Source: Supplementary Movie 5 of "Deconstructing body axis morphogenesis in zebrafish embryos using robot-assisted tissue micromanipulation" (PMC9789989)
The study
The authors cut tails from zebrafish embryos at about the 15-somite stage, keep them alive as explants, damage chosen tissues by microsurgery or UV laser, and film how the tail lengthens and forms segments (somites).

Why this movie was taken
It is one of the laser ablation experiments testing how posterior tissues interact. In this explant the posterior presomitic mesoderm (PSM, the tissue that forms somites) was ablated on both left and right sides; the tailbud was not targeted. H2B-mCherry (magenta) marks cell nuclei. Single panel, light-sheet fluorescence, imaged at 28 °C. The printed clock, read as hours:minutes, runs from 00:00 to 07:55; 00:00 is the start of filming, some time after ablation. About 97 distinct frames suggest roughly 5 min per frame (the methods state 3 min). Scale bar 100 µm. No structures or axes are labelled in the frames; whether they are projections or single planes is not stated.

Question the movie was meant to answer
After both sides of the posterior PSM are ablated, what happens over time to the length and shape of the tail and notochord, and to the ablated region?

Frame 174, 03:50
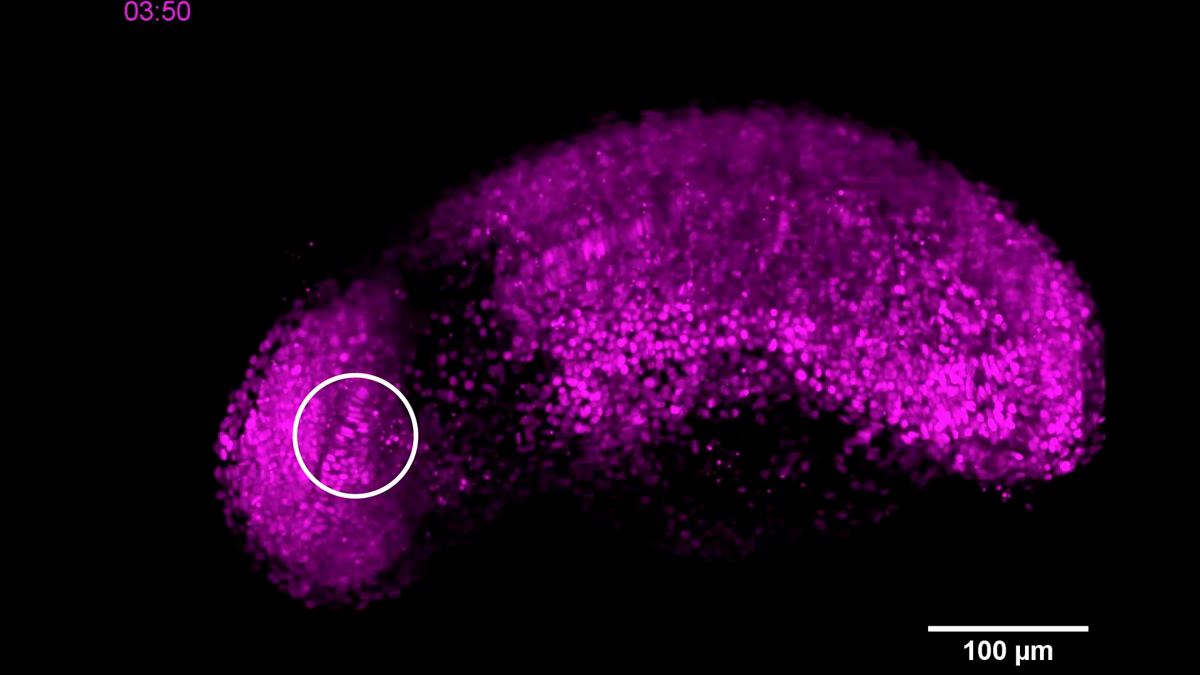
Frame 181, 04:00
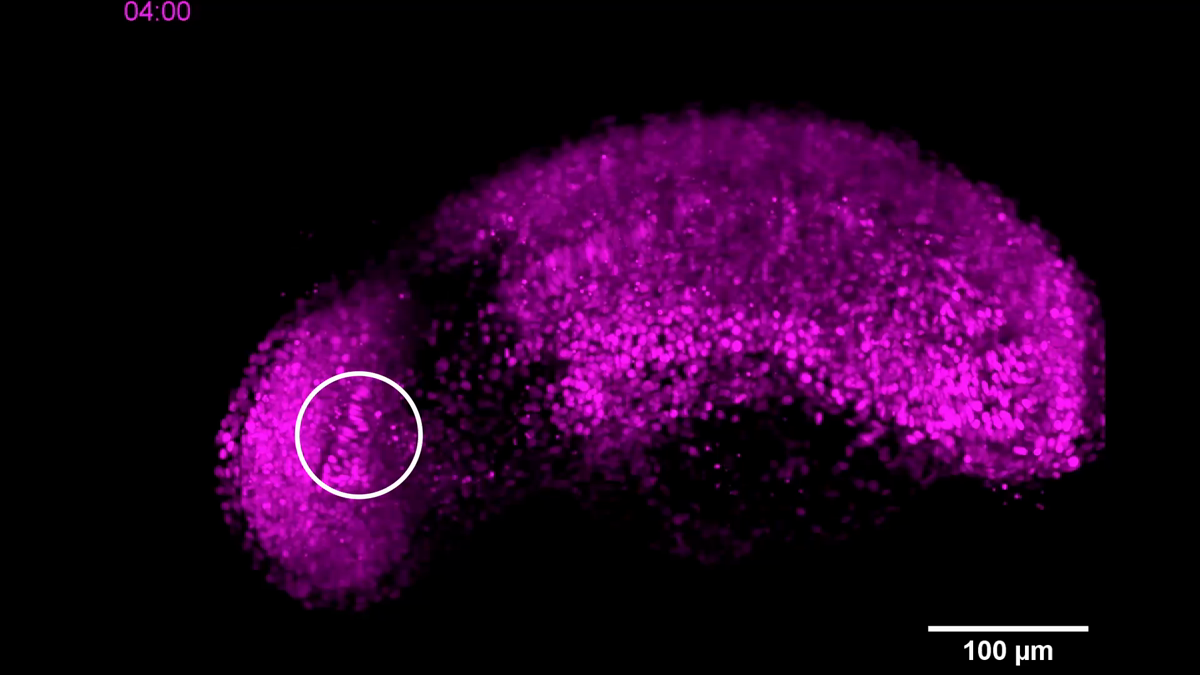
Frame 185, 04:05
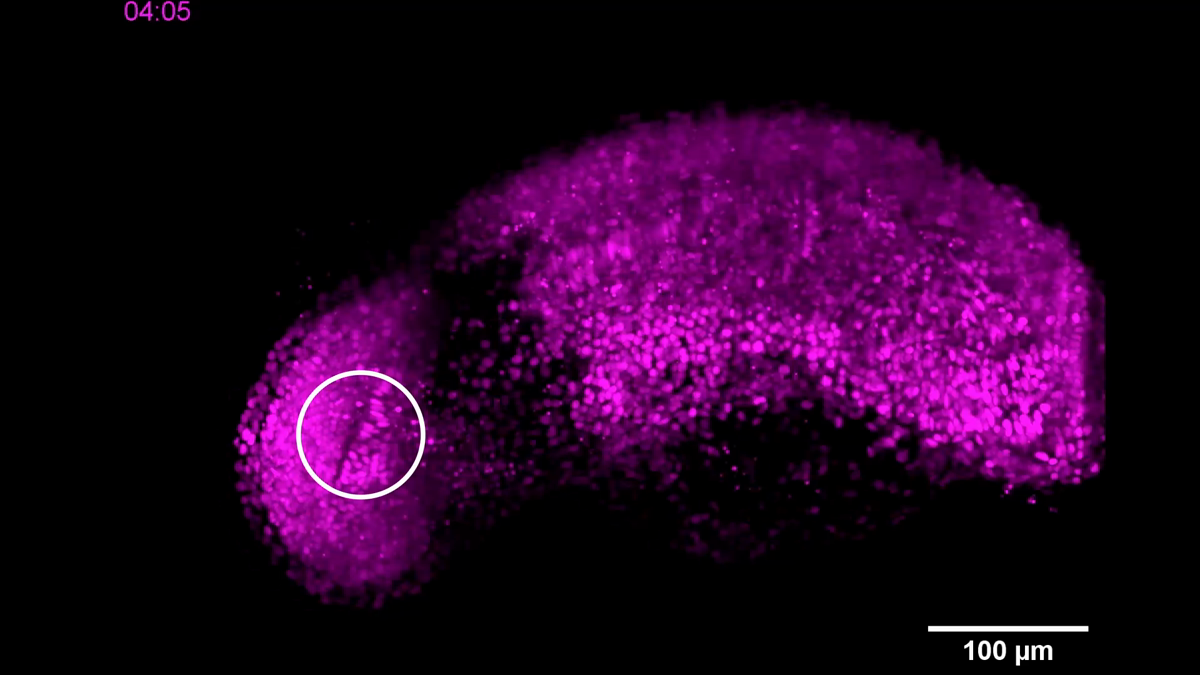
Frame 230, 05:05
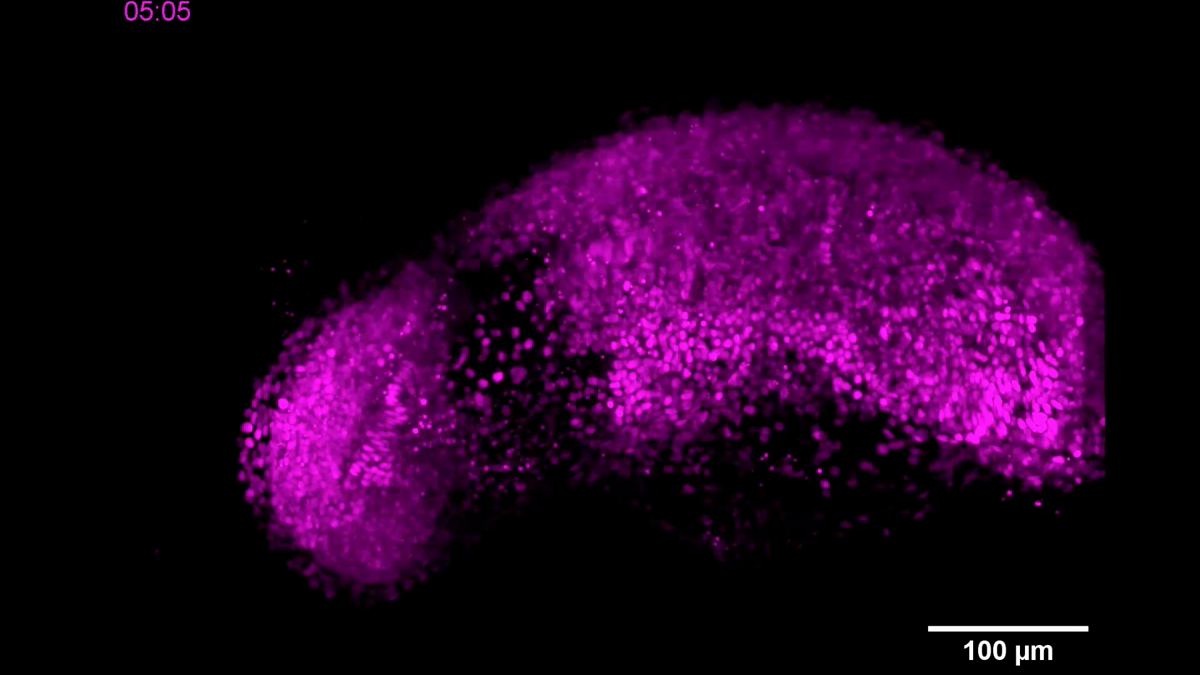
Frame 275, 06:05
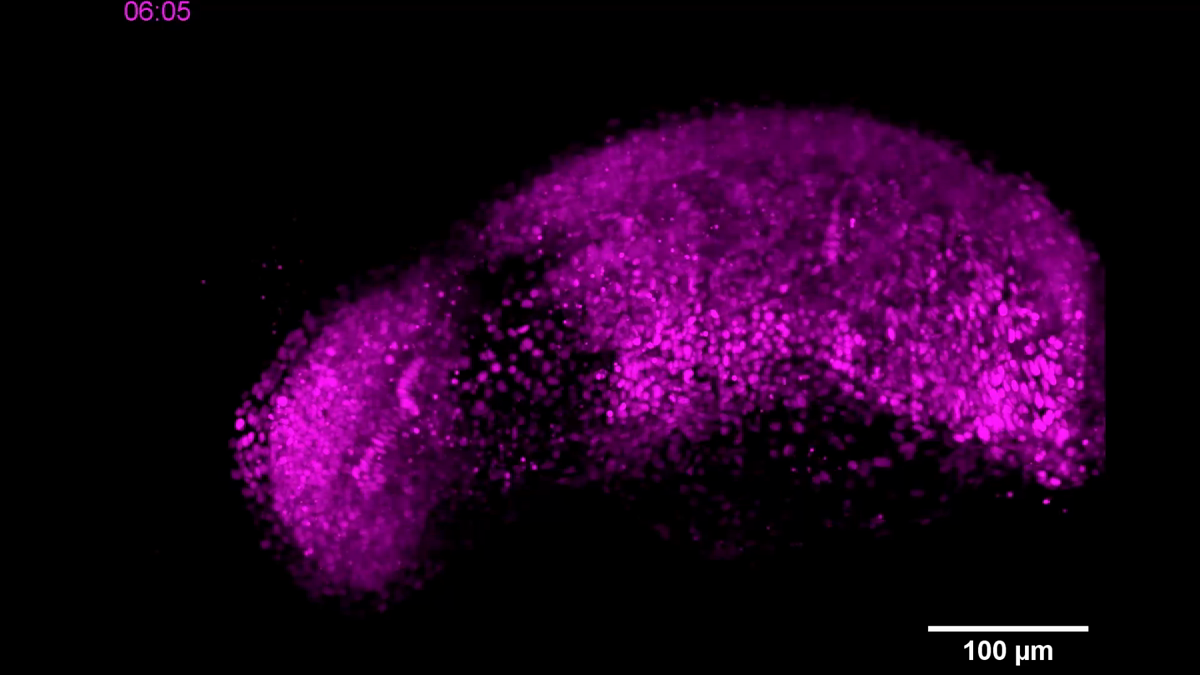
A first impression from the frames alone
Rod lengthens by more than half inside a tailbud whose outline hardly grows, and passes through a transient kinked shape. Frames: the rod grows from about 60 to 95-100 µm, while the dorsal and ventral limits of the tailbud stay within several micrometres, so it does not visibly grow along the rod's own steep axis either. At about 05:35-07:05 the dorsal end is a tight bright arc joined to an angled ladder; it becomes blunter by 07:55. Inference: the stack may be converting a broad cluster into a line without pushing on its surroundings, or buckling against resistance at its ends and then relaxing. These predict different things: simple narrowing conserves cell number and needs no compression, whereas buckling should strain rod cells and neighbours. Changing viewing depth could produce part of the curve.

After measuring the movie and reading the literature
New notochord lengthens inside a barely growing tailbud
In one fish tail explant filmed after the tissue beside its notochord was destroyed, the notochord rod in the tailbud lengthened by more than half while the tailbud's free outline hardly changed, and the kink near its front end persisted to the end of the film, so it was not a brief buckle that relaxed.

A zebrafish tail lengthens partly because notochord is added at its rear. In this one explant the tissue beside the posterior notochord was destroyed on both sides. The tests that would settle the finding could not be run: three-dimensional tracing, cell counts, a recoil cut, an unablated control and a second nuclear movie. All that follows is two-dimensional.

The lengthening is seen. The rod goes from about 64 to 100-108 µm between 03:50 and 07:55, by eye, with several micrometres of doubt at each end. The ventral limit stays within about 15 µm and the dorsoventral chord does not increase. The dorsal side cannot be judged, because the rod points into the neck joining tailbud and trunk.

Tracking shows that the formed ladder hardly stretches: 7 of 7 accepted points on it move 22.5-25.8 µm from frame 230 to 358, while the next point down, in the cluster, moves 14 µm. An earlier start gives the same order. The lengthening thus seems to lie where the cluster becomes a ladder. Two patches further down failed, and the rod's own lower tip was not tracked. Whether cells are added or only rearranged is untested.

The rod moves further than 40 of 43 flank points, which overlap. This does not establish slip at its surface: tissue 9-19 µm to the dorsal side and tissue beyond the upper tip move almost as far, and early on the near flank keeps pace. A broad tailbud flow is a fair rival.

The transient kink is refuted as to time. Its angle stays at 99-114 degrees at all 12 sampled times and its limbs keep their lengths; it does not relax. Its cause is open. Separate oblique nuclei before and after, and a nearly straight rod in the paper's single-plane picture at 8 h, favour irregular stacking. Against that, at frames 258-275 the hook is a smooth arc steeper than the rungs, the tensor data on the rungs are inconsistent, and its formation was not tracked. A fixed bend is not excluded. The embedded explant in Movie 3 shows a clear buckle for comparison: a smooth bend that deepens over hours.

The source paper already reports, citing this movie, that the notochord keeps elongating while the tail stalls, assigns it to progenitor addition, and proposes that posterior PSM prevents forward sliding. Posterior addition is also known from intact embryos. What is left is a displacement map and a lasting hook in one explant: modest additions, without a control.

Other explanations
1) Fixed bend or buckle formed about f200-230 and never relaxed: about 25%. For: at f258-275 the hook is a smooth continuous arc whose lower limb (57-60 degrees) is steeper than rungs; rung orientations in the same tensor table are inconsistent, so the rung match is by eye only; angle sharpens about 10 degrees. Against: near-straight rod in the single-plane figure, limbs constant.
2) Buckle that relaxes by 07:55, as proposed: about 5%. Against: no opening at 12 sampled times.
3) Floor plate or hypochord forming the hook: about 10%; no marker.
4) For the lengthening, narrowing of a fixed cluster without added cells: about 30%. For: the cluster visibly narrows into a ladder. Cell number uncounted.
5) Depth or contrast change revealing existing rod: about 15% as main cause of lengthening. For: view and brightness change, projection not stated. Against: the texture itself moves, NCC about 0.95 on the upper rod.
6) Whole tailbud turning or flowing dorsally: contributes certainly (flanks 14-19 µm), and may explain most motion of the formed rod.

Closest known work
PMC9789989 (opened) is nearest: same movie, same notochord elongation during tail stall, proposed clamp. Left as new: a local displacement map and a lasting hook, in one explant.
PMC8327291 (opened, passages): posterior addition of notochord cells, and anterior expansion that displaces notochord posteriorly relative to neighbours; here the motion is the other way, after ablation.
PMC13615686 (opened, passages): progenitor addition and vacuolation set notochord length; no PSM ablation.
PMC11845790 (opened, passages): tailbud flows and mutants; no such case found in the passages read.
PMC7012607, PMC7645368 (abstracts only): notochord or spine kinks at other stages and from other causes.

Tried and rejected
My earlier claim of a tracked stationary lower tip: the points lie below the rod. My earlier wording of rod slip past flanks: weakened by equal motion at 9-19 µm dorsally and beyond the tip. Optical flow returned nothing. Chord along the rod axis merges with the neck. Tailbud/gap edge too noisy to show closure. Structure tensor inconsistent on the ladder and cannot decide whether the lower limb is rungs. Time series noisy, and before f230 the ring limits trust. Movies 1, 3, 6 are not matched controls.

